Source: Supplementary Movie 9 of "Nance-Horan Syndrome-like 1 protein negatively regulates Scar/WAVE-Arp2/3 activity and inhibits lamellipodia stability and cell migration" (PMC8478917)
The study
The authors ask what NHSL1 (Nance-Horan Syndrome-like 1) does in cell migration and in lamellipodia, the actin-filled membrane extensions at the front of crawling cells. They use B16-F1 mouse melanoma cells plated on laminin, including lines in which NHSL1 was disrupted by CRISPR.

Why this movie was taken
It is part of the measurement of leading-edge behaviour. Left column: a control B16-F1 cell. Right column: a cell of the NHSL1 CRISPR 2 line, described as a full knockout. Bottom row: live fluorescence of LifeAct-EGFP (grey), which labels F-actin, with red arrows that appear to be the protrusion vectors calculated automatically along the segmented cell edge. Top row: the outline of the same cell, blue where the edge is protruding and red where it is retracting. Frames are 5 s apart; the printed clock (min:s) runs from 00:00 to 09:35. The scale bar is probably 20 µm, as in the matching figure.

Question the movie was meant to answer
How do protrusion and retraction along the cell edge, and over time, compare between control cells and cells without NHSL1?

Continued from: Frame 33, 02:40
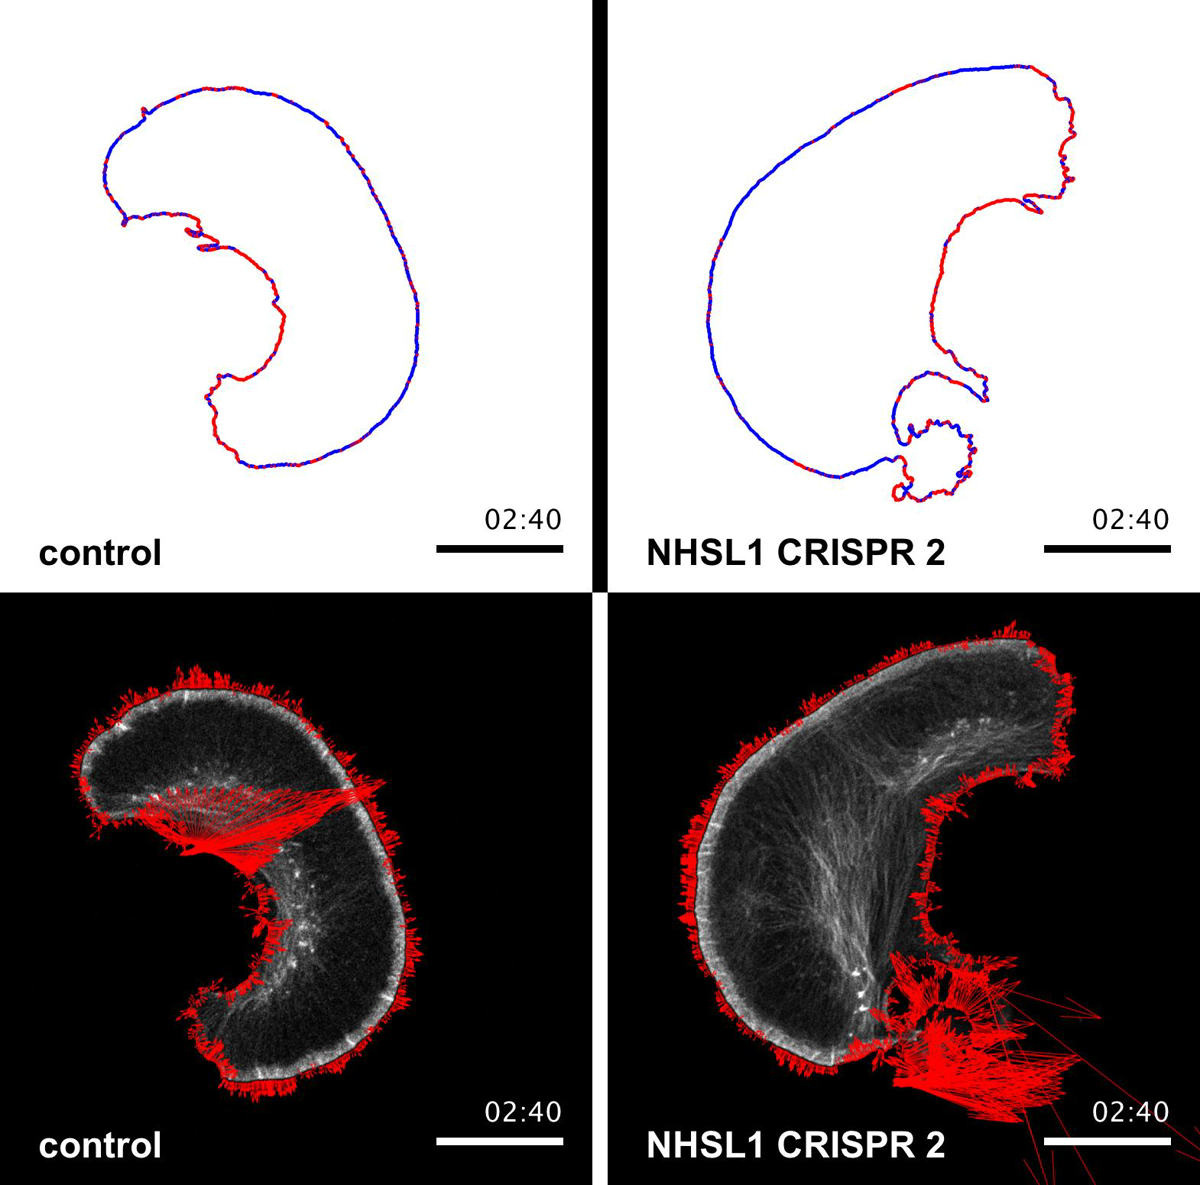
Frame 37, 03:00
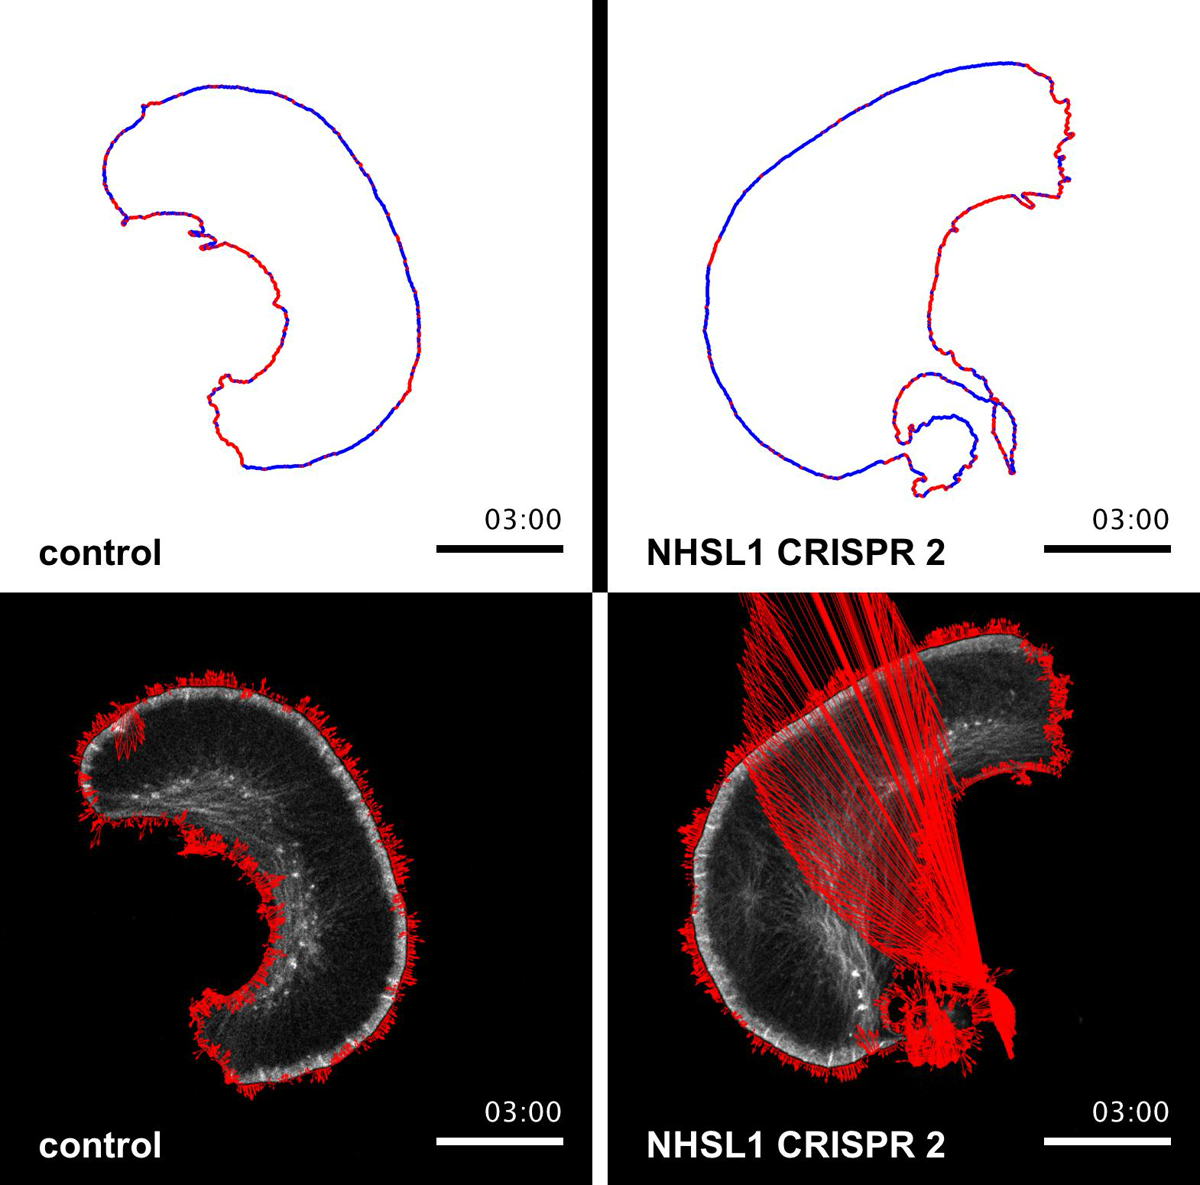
The knockout cell keeps its tail, joined by a very narrow neck: the outline recovers it at 02:45, drops it at 02:50, then holds it at 02:55 and 03:00. The neck is at the limit of LifeAct detection, and the giant vectors come from the tail's reappearance. Its tip has drawn in by only about 1 to 2 µm since 02:35, so the distal tail is probably still adherent while the neck thins.

Both cells otherwise keep crawling. Over 20 s the knockout's front gains roughly 0.3 to 0.5 µm, with one short retracting stretch on its otherwise mostly protruding arc. The control's front gains about 0.1 to 0.3 µm, with retractions still scattered along it, while its concave rear follows by up to about 0.5 µm. Slightly more net actin-driven protrusion in the knockout would fit this, but the difference is small and from one cell each.

The control's spike shrinks to a small step at the edge but stays in the same place beside the same bundle, so it is probably a microspike whose tip hovers near the edge, though vectors there flip sign between frames. Uncovered by vectors, its rear bundles form a continuous arc along the concavity, well placed to contract the rear.

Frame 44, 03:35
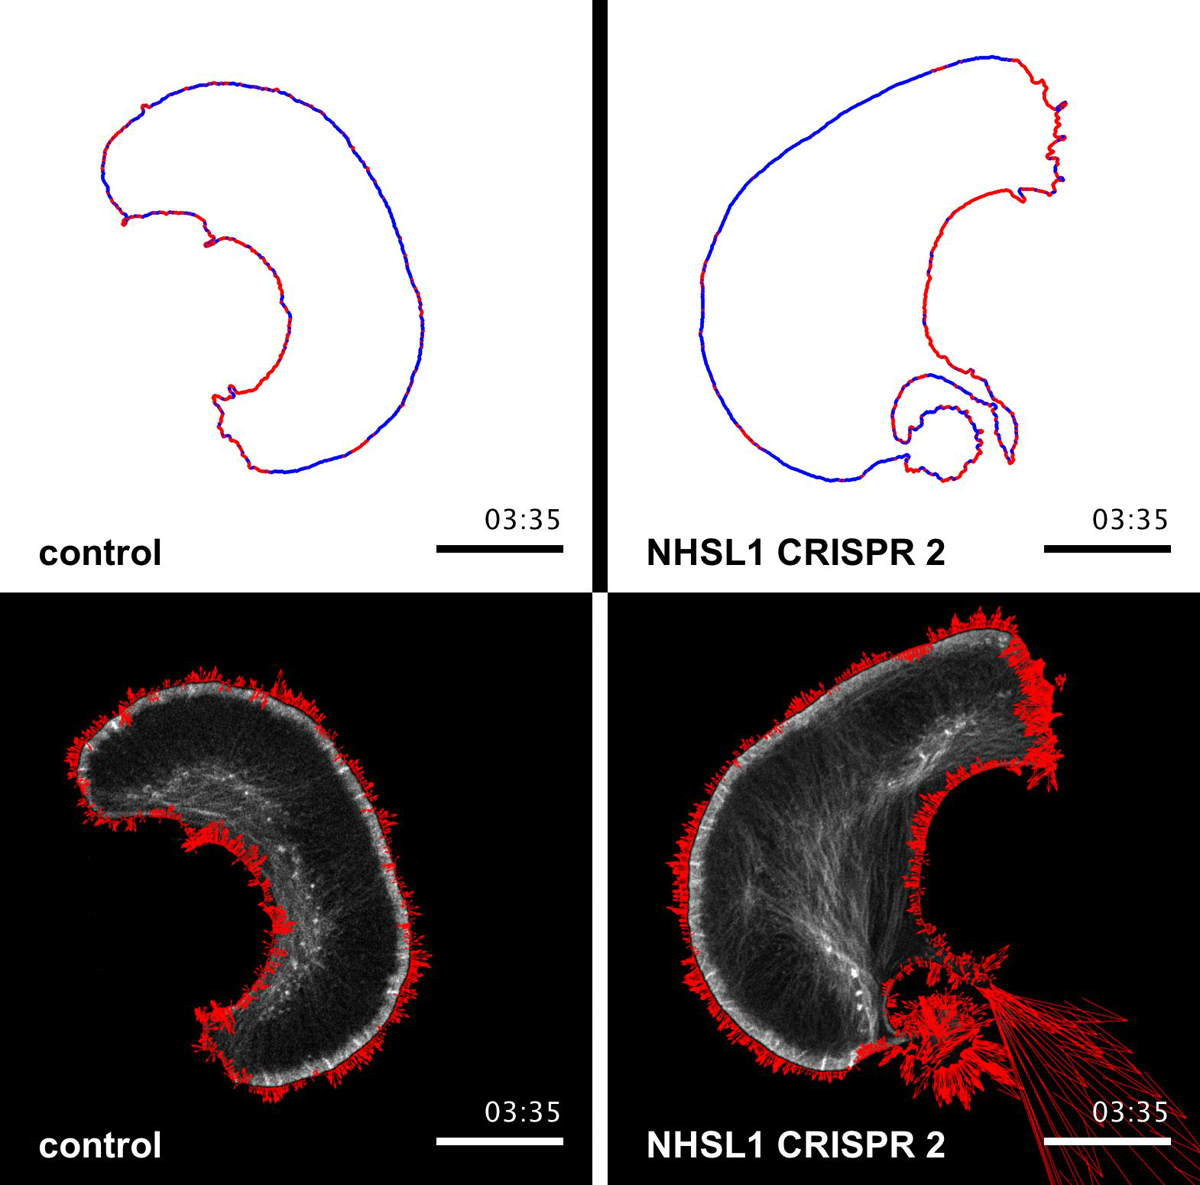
Both cells keep crawling steadily, and over 35 s the knockout again moves slightly farther. Its front advances fairly evenly by about 0.6 to 0.8 µm, and up to about 1 µm toward the upper corner, while the control gains about 0.3 to 0.5 µm along its front and less toward its upper flank. The knockout's upper arc pauses briefly around 03:05 and recovers, so local stalls still do not stop its net advance. The gap between the cells is too small to assign to NHSL1.

The knockout's concave rear follows by about 1 µm, slightly more than its front, and its upper flank is drawn in by a similar amount. Bundles along the rear of that arm seem to gather into thicker strands, perhaps as myosin compacts them. The control's rear moves about 0.6 µm, with more retraction at its lower flank.

The knockout's tail drops out of the outline at 03:15 and 03:20 but is back by 03:25, again a detection lapse at its thin neck. Its tip has drawn in by about 1.5 µm overall, consistent with slow release from laminin.

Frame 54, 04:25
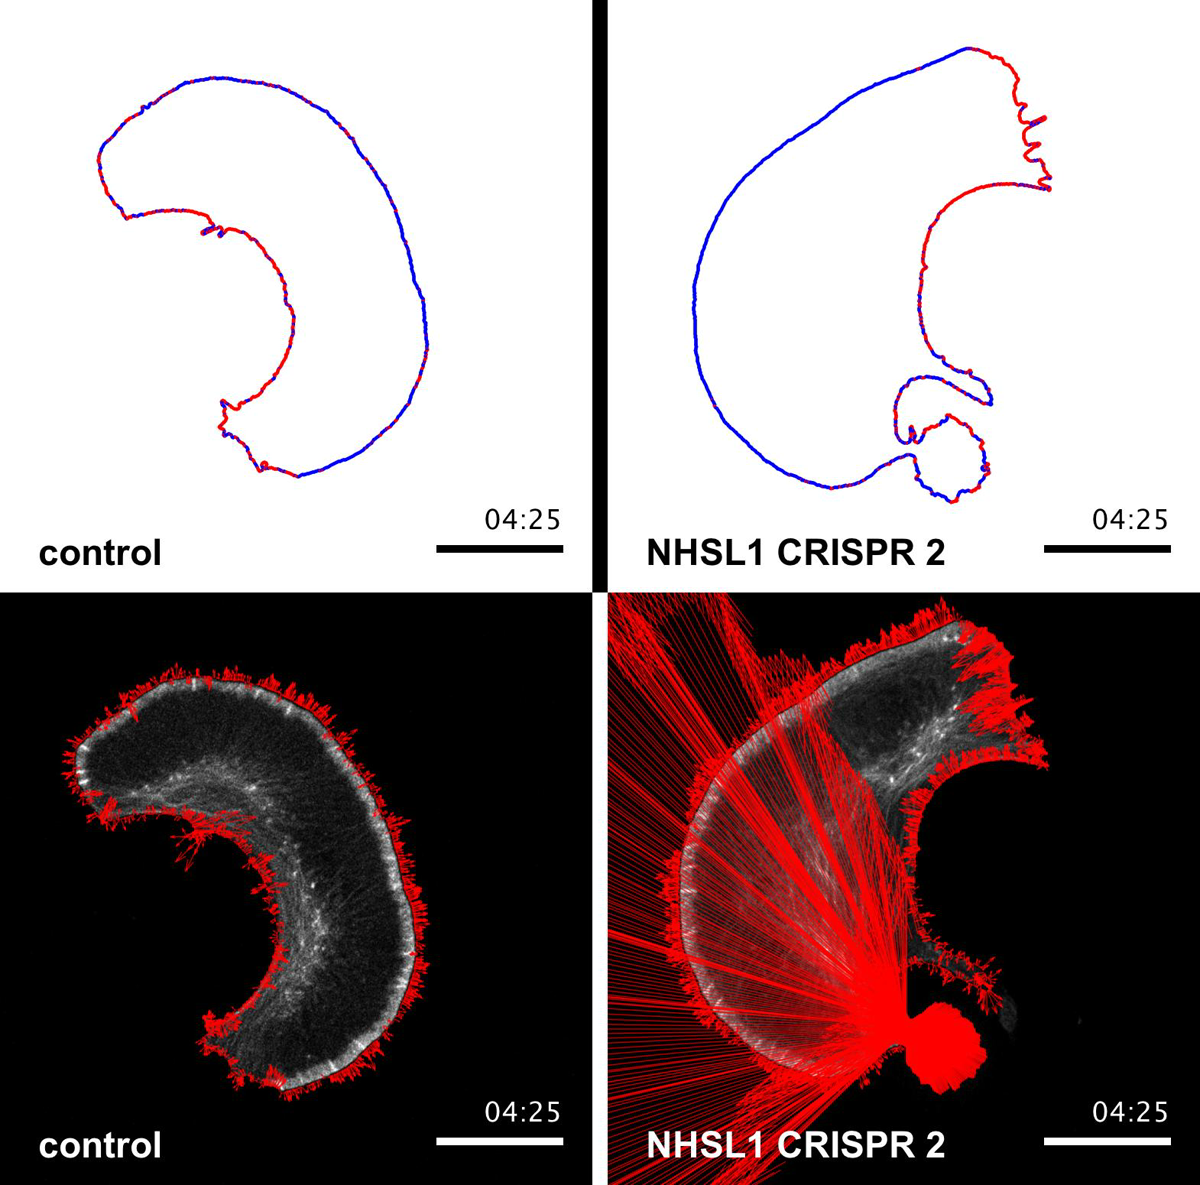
Both cells keep crawling, and the knockout's lead is clearer over these 50 s. Its front gains about 1.0 to 1.3 µm, against roughly 0.5 to 0.8 µm for the control. By 04:25 the knockout's front is protruding almost without a break, while brief retractions still dot the control's. Because this difference has now recurred over several intervals, more sustained net actin assembly in the knockout becomes more plausible, though it could still be variation between two individual cells. The control's lowest front end begins to be drawn in by up to about 1 µm.

The knockout's upper flank is pulled in by about 2 to 3 µm, leaving deeper notches between thin projections. These are probably retraction fibres held by residual laminin adhesions as the membrane between them recedes. The nearby bundles remain thick and bright, consistent with local contraction. Its rear concavity follows by only about 0.8 µm.

The distal tail changes form: from a tapered end it contracts into a compact oval body about 3 by 4 µm, sitting still beyond a neck that LifeAct no longer resolves, while the outline keeps only the proximal stub. The tail is probably pinching apart, its adherent end staying behind. The giant vectors are edge mismatches around the merged fragment.

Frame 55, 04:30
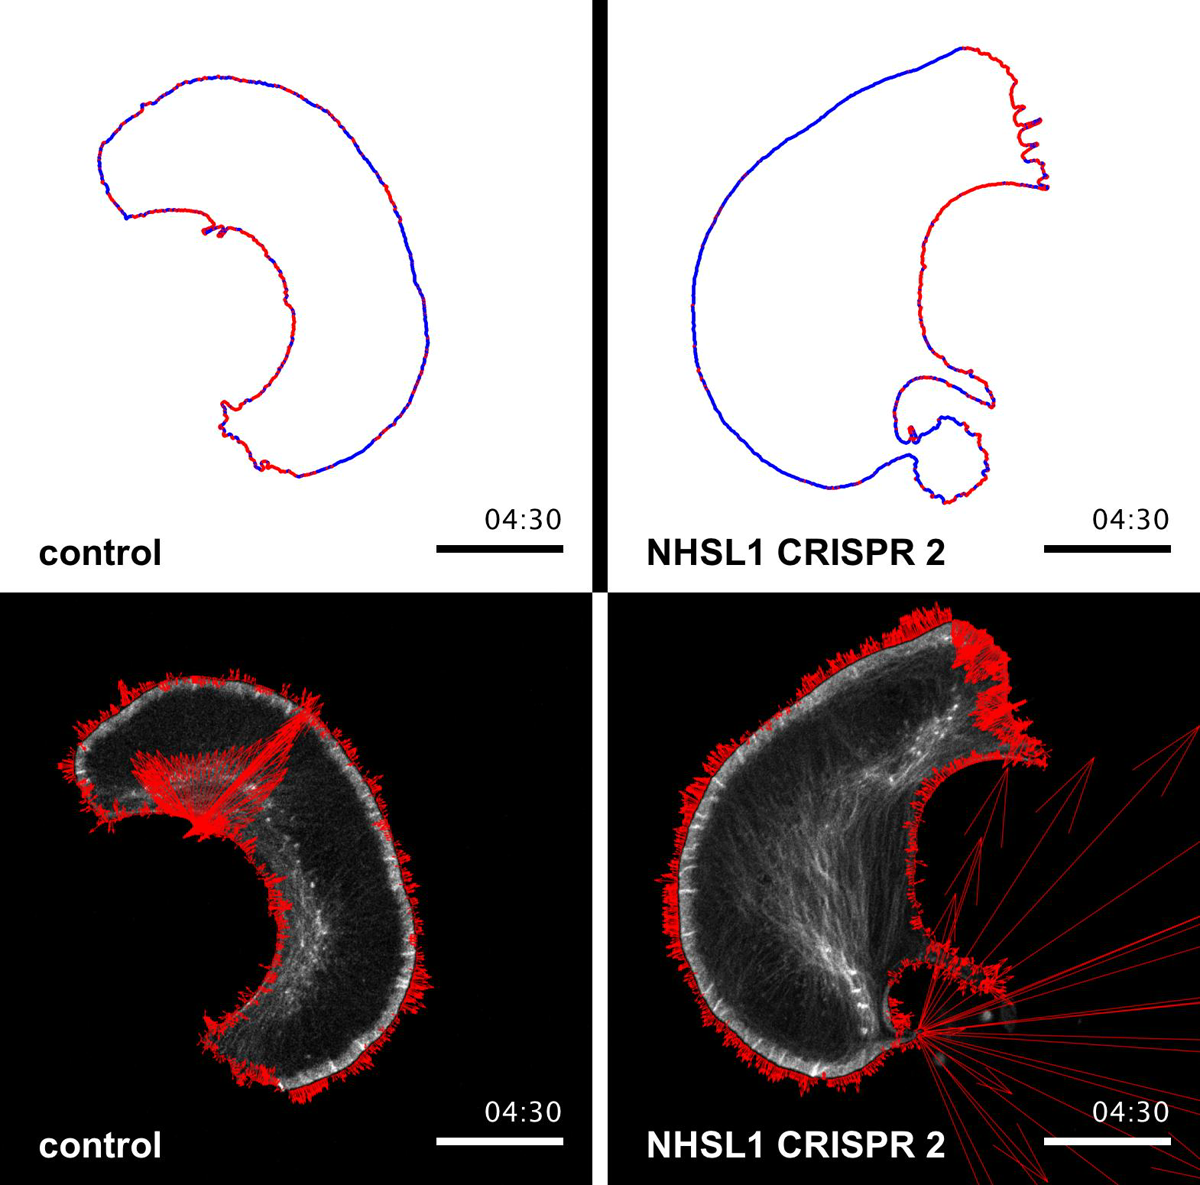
Both cells hold the same crawling state, with fronts moving only about 0.2 µm or less in these 5 s. The control's leading edge again breaks into short retracting stretches, especially along its upper arc, while its upper flank mostly switches to protrusion. The knockout's front keeps protruding almost without interruption. This fits the recurring contrast in steadiness, but sign changes this small are partly detection noise.

The knockout's upper flank is drawn in by up to roughly 0.5 µm, outpacing its own front, so local contraction and yielding adhesions probably still dominate there.

With the giant vectors gone, LifeAct shows the knockout's bundles fanning from the lower flank, where they are thickest and beaded, toward the upper arm, with finer parallel bundles along the rear. The beads may be sites where myosin compacts actin or bundles meet adhesions. Short microspike-like bundles sit within an otherwise even lamellipodial band, so Arp2/3-type protrusion and bundled actin coexist without NHSL1. The merged round fragment holds only faint specks of F-actin and no lamellipodium.

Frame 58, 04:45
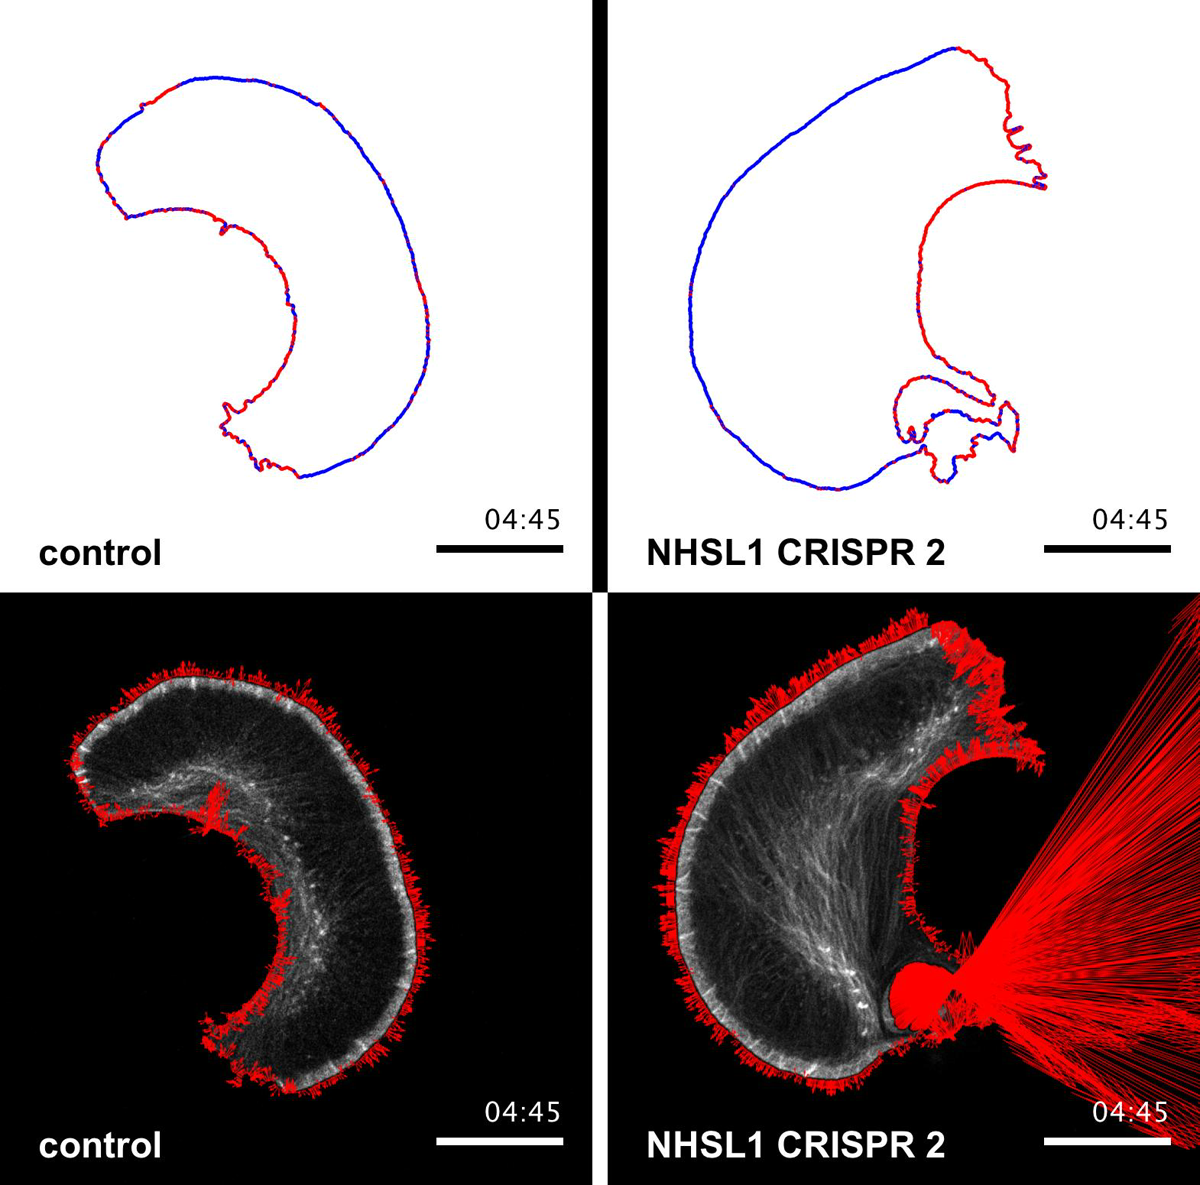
Both cells keep crawling, and the control shows how quickly its front can recover. At 04:40 retractions spread over more than a third of its front, mainly along the upper arc and the shoulder beside it, but by 04:45 the shoulder is protruding again and less than a fifth of the front is retracting. The front gains only about 0.1 to 0.2 µm, so assembly and rearward flow are probably close to balanced there and small shifts, or detection noise, flip the sign. The knockout's front also pauses briefly on its upper arc at 04:40, then protrudes almost unbroken, gaining roughly 0.3 to 0.5 µm.

The knockout's upper flank is drawn in by about 1 µm, and its uppermost thin projection shortens by nearly 3 µm while the flank's far tip stays put. This supports retraction fibres releasing from laminin one by one rather than together, probably under pull from the nearby bundles.

The giant vectors come from the loose fragment leaving the outline at 04:40 and rejoining it at 04:45, not from motility.

